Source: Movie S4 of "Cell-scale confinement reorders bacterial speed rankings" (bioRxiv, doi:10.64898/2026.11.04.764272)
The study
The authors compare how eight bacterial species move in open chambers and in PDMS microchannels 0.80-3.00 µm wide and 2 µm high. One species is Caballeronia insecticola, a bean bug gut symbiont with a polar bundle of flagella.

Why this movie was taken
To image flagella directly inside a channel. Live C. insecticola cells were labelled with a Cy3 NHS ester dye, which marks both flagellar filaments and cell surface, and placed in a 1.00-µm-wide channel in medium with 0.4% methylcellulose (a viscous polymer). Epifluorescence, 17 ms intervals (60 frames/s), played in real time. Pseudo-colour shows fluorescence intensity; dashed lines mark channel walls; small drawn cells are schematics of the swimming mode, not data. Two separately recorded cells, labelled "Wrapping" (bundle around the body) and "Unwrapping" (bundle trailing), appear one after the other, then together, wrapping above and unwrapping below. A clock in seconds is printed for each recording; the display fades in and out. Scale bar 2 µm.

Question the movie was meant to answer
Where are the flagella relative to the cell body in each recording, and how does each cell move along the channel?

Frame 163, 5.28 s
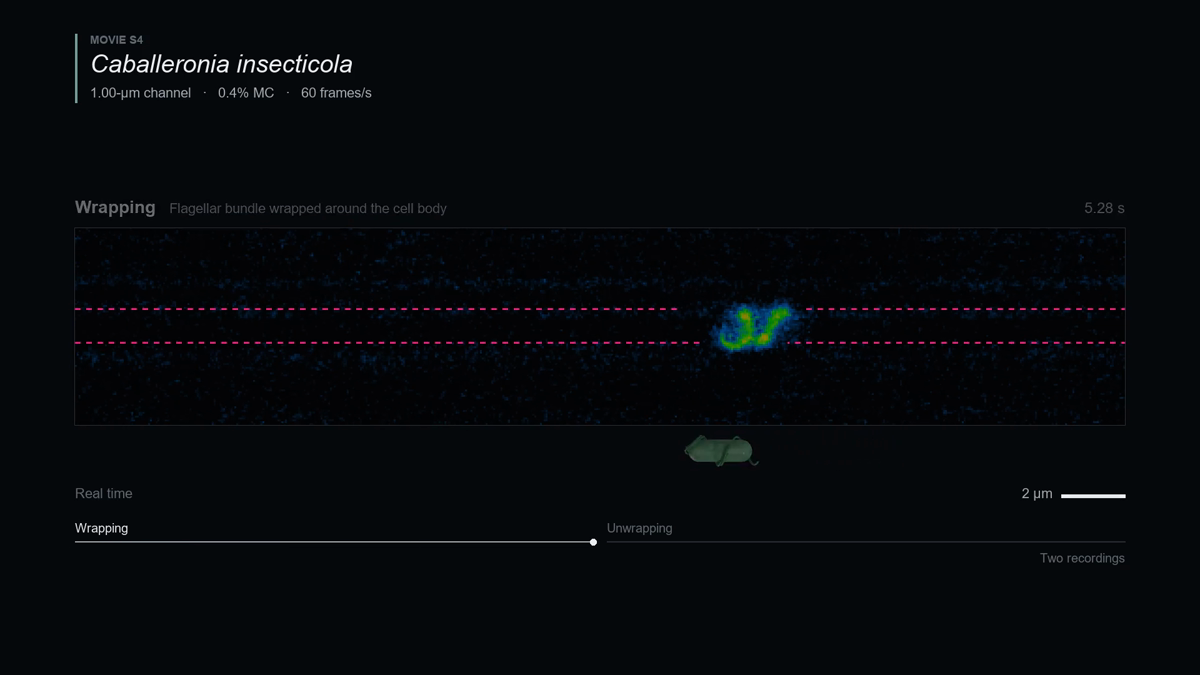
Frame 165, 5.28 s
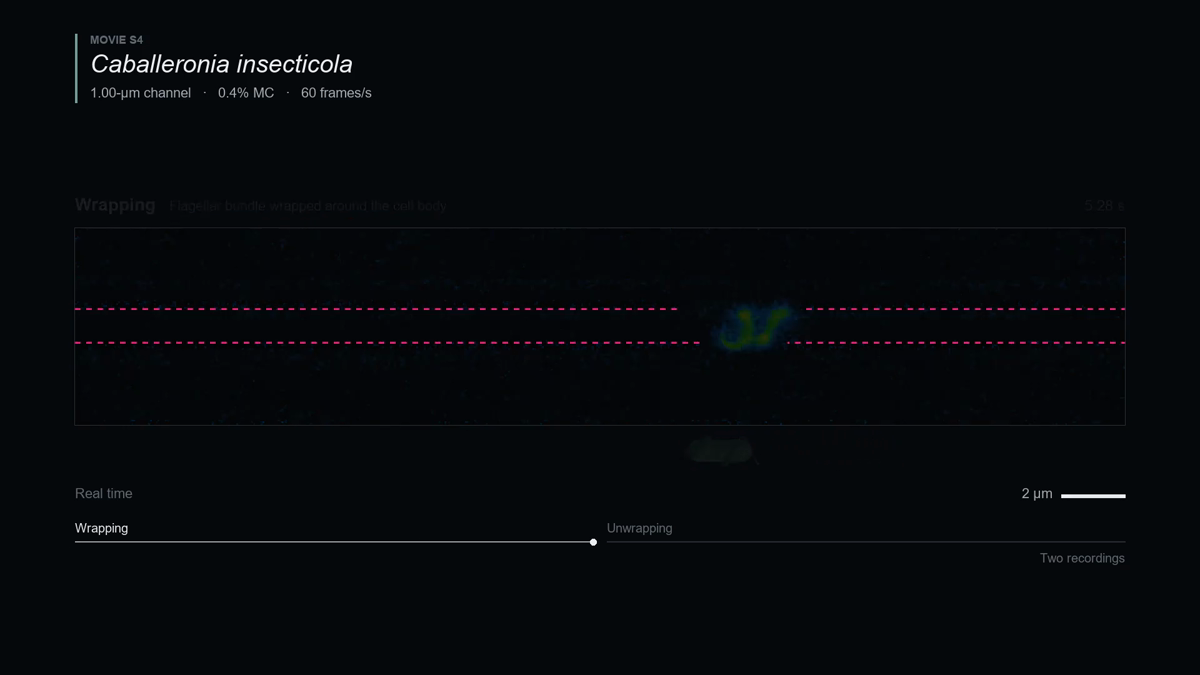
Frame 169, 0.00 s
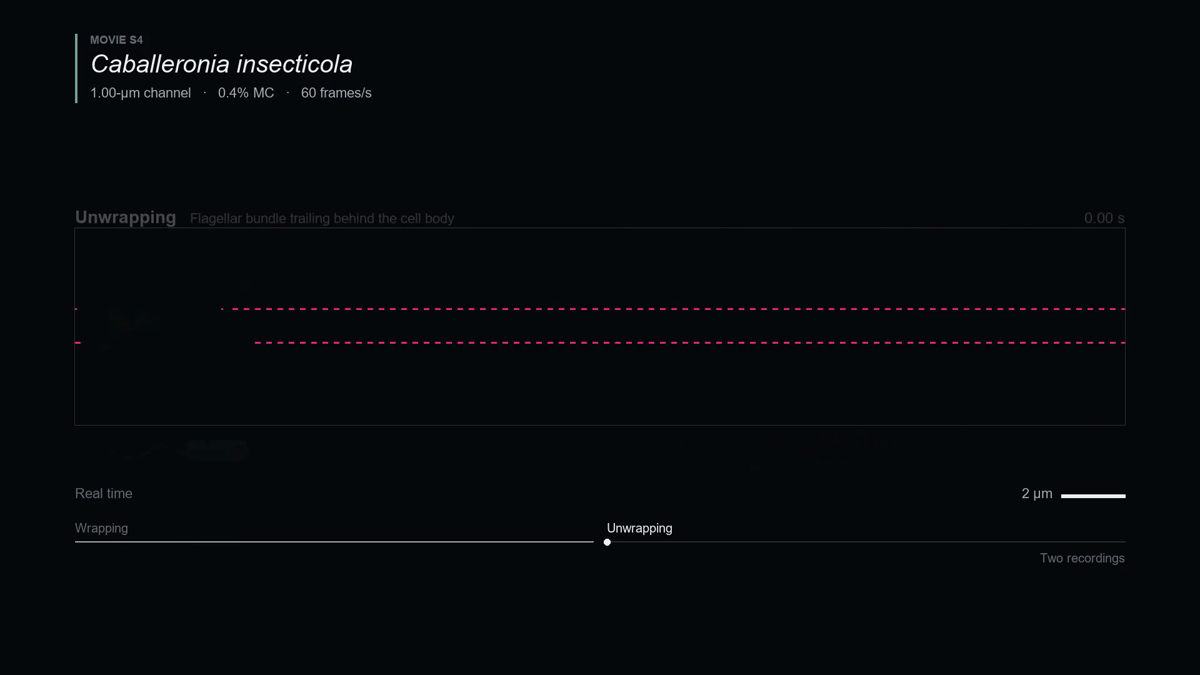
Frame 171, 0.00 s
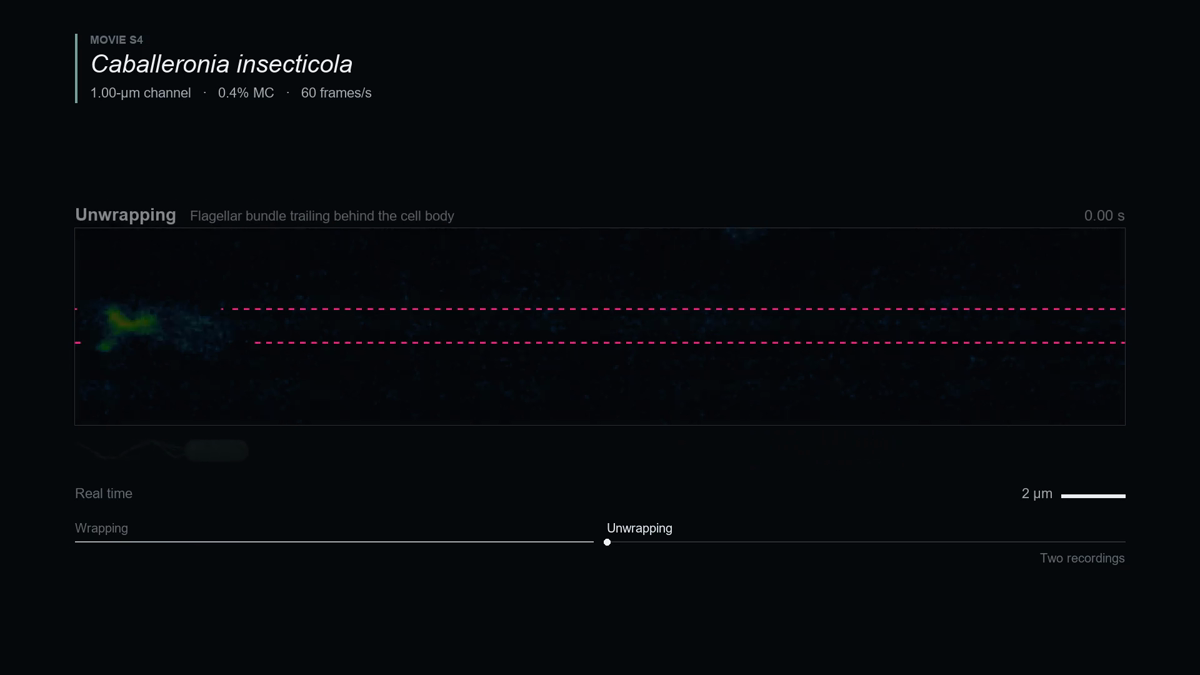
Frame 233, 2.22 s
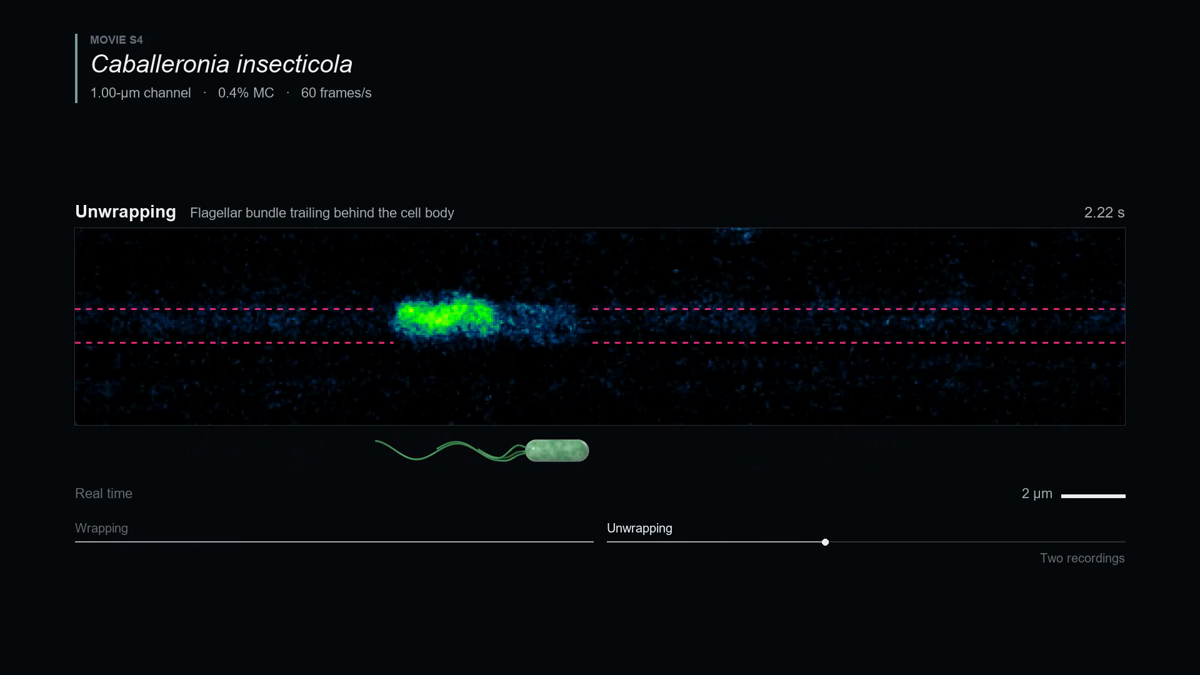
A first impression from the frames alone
The trailing bundle starts short and forked, then becomes one long wave. Seen: at 0.00 s the bundle is forked at its free end and only about 2 µm long, and at 0.10 s it has a compact three-armed shape. By 0.55 s it is about 2.7 µm long, and by 1.13 s it is a single sharp wave a little over 3 µm long. The cell moves only about 2-3 µm/s in the first 0.3 s, then speeds up. My notes treated this as a slanted bundle swinging across the channel. Inference: filaments may begin splayed or folded and then gather into one bundle, perhaps after a reversal or an unwrapping just before the recording. Another forked shape at 3.60 s, during fast swimming, shows that a fork need not mean poor thrust. Established elsewhere: flagellar bundles can splay when motors change direction. Overlap of a rotating helix within one exposure is the main alternative.

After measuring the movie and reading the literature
Swinging flagella often look short and forked
In one swimming bacterium the trailing flagella look short and forked at the start of the clip, but similar shapes return later and mostly fit one bundle tilting in depth, while part of the first quarter-second remains unexplained.

The first reader saw a trailing bundle that starts short and forked and becomes one long wave, and suggested filaments splayed and then gathered. The shapes are real, but the one-way sequence is not, and the cause of one part of the opening cannot be decided. All of this is one cell in one recording.

The movie plays the recording twice with different raw exposures; interleaving gave 255 exposures. At 0.00 s the bundle spans 1.7 um and has a separate spot at its free end. At 0.10 s it has three arms, and until 0.27 s it lies at 50-60 degrees to the channel, sharp at the base and blurred at the tip. Of seven short-span episodes this is the longest, 14 exposures against 1-4. The bundle base then advances at 2.0 um/s, against 5.8 later, though the body front slows less, to 3.9.

The next exposures break the proposed sequence. One unforked wave is present at 0.30-0.35 s, two pieces return by 0.48 s, then a compact form and a broad blur. Later I count three two-piece events and two Y shapes. The 0.00 s image best matches 3.567 and 0.483 s (0.89 and 0.88; median 0.70). Recurrence rules out a single gathering event, but not repeated splaying.

So I compared models using the helix dimensions of Fig. 1b and the channel height. Two splayed helices beat one in 15 of 15 synthetic splayed images and 0 of 15 synthetic single ones. They won in 0 of 13 later short or forked exposures and 0 of 17 at 1.0-1.7 s. Tilt improved the fit in 14 of 14 early exposures and 11 of 13 recurrences. Thus the fork at 0.00 s and its later copies are adequately explained by one bundle tilting through focus.

Against this reading, two helices won narrowly in 7 of 14 exposures before 0.28 s: 0.10 s and 0.167-0.267 s. A partial opening, or a bent single bundle that my rigid model cannot represent, remains possible there. Motor direction, filament number and events before 0.00 s are untested.

Projected length does not predict speed: the cell is slow at 1.1-1.65 s with its bundle near its longest. Fig. 5a prints only long waves; Fig. S4 covers wrapped filaments; I found no text on forked poses. Loose tufts and bundle disassembly are already reported in P. putida (PMC5711944). Little is left as new, so the score is low.

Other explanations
1. Filaments partly splay at about 0.10-0.27 s, then gather by 0.30 s. For: 7 of 14 early exposures, slow base speed. Against: small margins; the initial fork at 0.00-0.083 s does not need it; 0 of 13 later forks need it. About 25%. Recurrence alone does not exclude it, since splaying could also recur.
2. A single bundle that is bent at the hook or along its length (overwhirling, as in the model of PMC9021275). My rigid straight-axis helices cannot test it; it might also explain the moderate fits at 0.167-0.267 s. About 15%.
3. A reversal or unwrapping just before 0.00 s as the trigger. Nothing earlier is shown; the body front already advances rightward (4.6 to 5.7 um in 0.3 s). Cannot be tested; could accompany any of the above.
4. Display or compression artefact. Rejected: shapes change smoothly between exposures from two separately displayed passes.
5. A longer bundle swims faster. Not supported: span is 3.0-3.3 um through most of 1.13-1.6 s while the front moves at 1.5 um/s (1.1-1.65 s); overall length-speed correlation -0.31, circular-shift p=0.10.

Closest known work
Nearest: PMC5711944 (opened, passages read), P. putida. Same: a trailing polar bundle; it reports cells driven by a loose open tuft, bundle disassembly in motor pauses, and a whip-like wrapped-to-push stroke. Differs: species. Left as new: at most the same behaviour in a channel in C. insecticola, in one cell, not established.
PMC12820085 (opened, passages read): C. insecticola in one-micrometre passages, wrapped and unwrapped, with possible protrusion of filaments through gaps. Differs: no account of forked or foreshortened trailing bundles in the passages read.
PMC9021275 (opened, passages read): simulated lophotrichous cell with overwhirling. Differs: model only.
PMC3747275 (search abstract only, not opened): simulated unbundling of peritrichous flagella.

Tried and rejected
Skeleton branch counts flag noise in broad frames. Automatic piece counts depend on threshold, so events were counted by eye. Length or area against speed: circular-shift p=0.10 and 0.29. My first helix fits (0.89-0.95 early, 0.86-0.94 for 0.8-2.9 s) were too permissive: several early fits used a radius above 0.40 um, larger than Fig. 1b, and some tilts exceed the channel height; they are replaced by a check. In the intermediate test two helices won only at 0.10 s of six early exposures, but its early margins (-0.035 to +0.014) were already nearer zero than those at 0.8-2.9 s (-0.047 to -0.097), and 4 of 12 synthetic pairs fitted a single helix at 0.90 or above. Side note: the bundle extends up to about 0.9 um outside the drawn lower wall at 0.11-0.46 s, so either the drawn walls or the confinement is imperfect; not pursued.

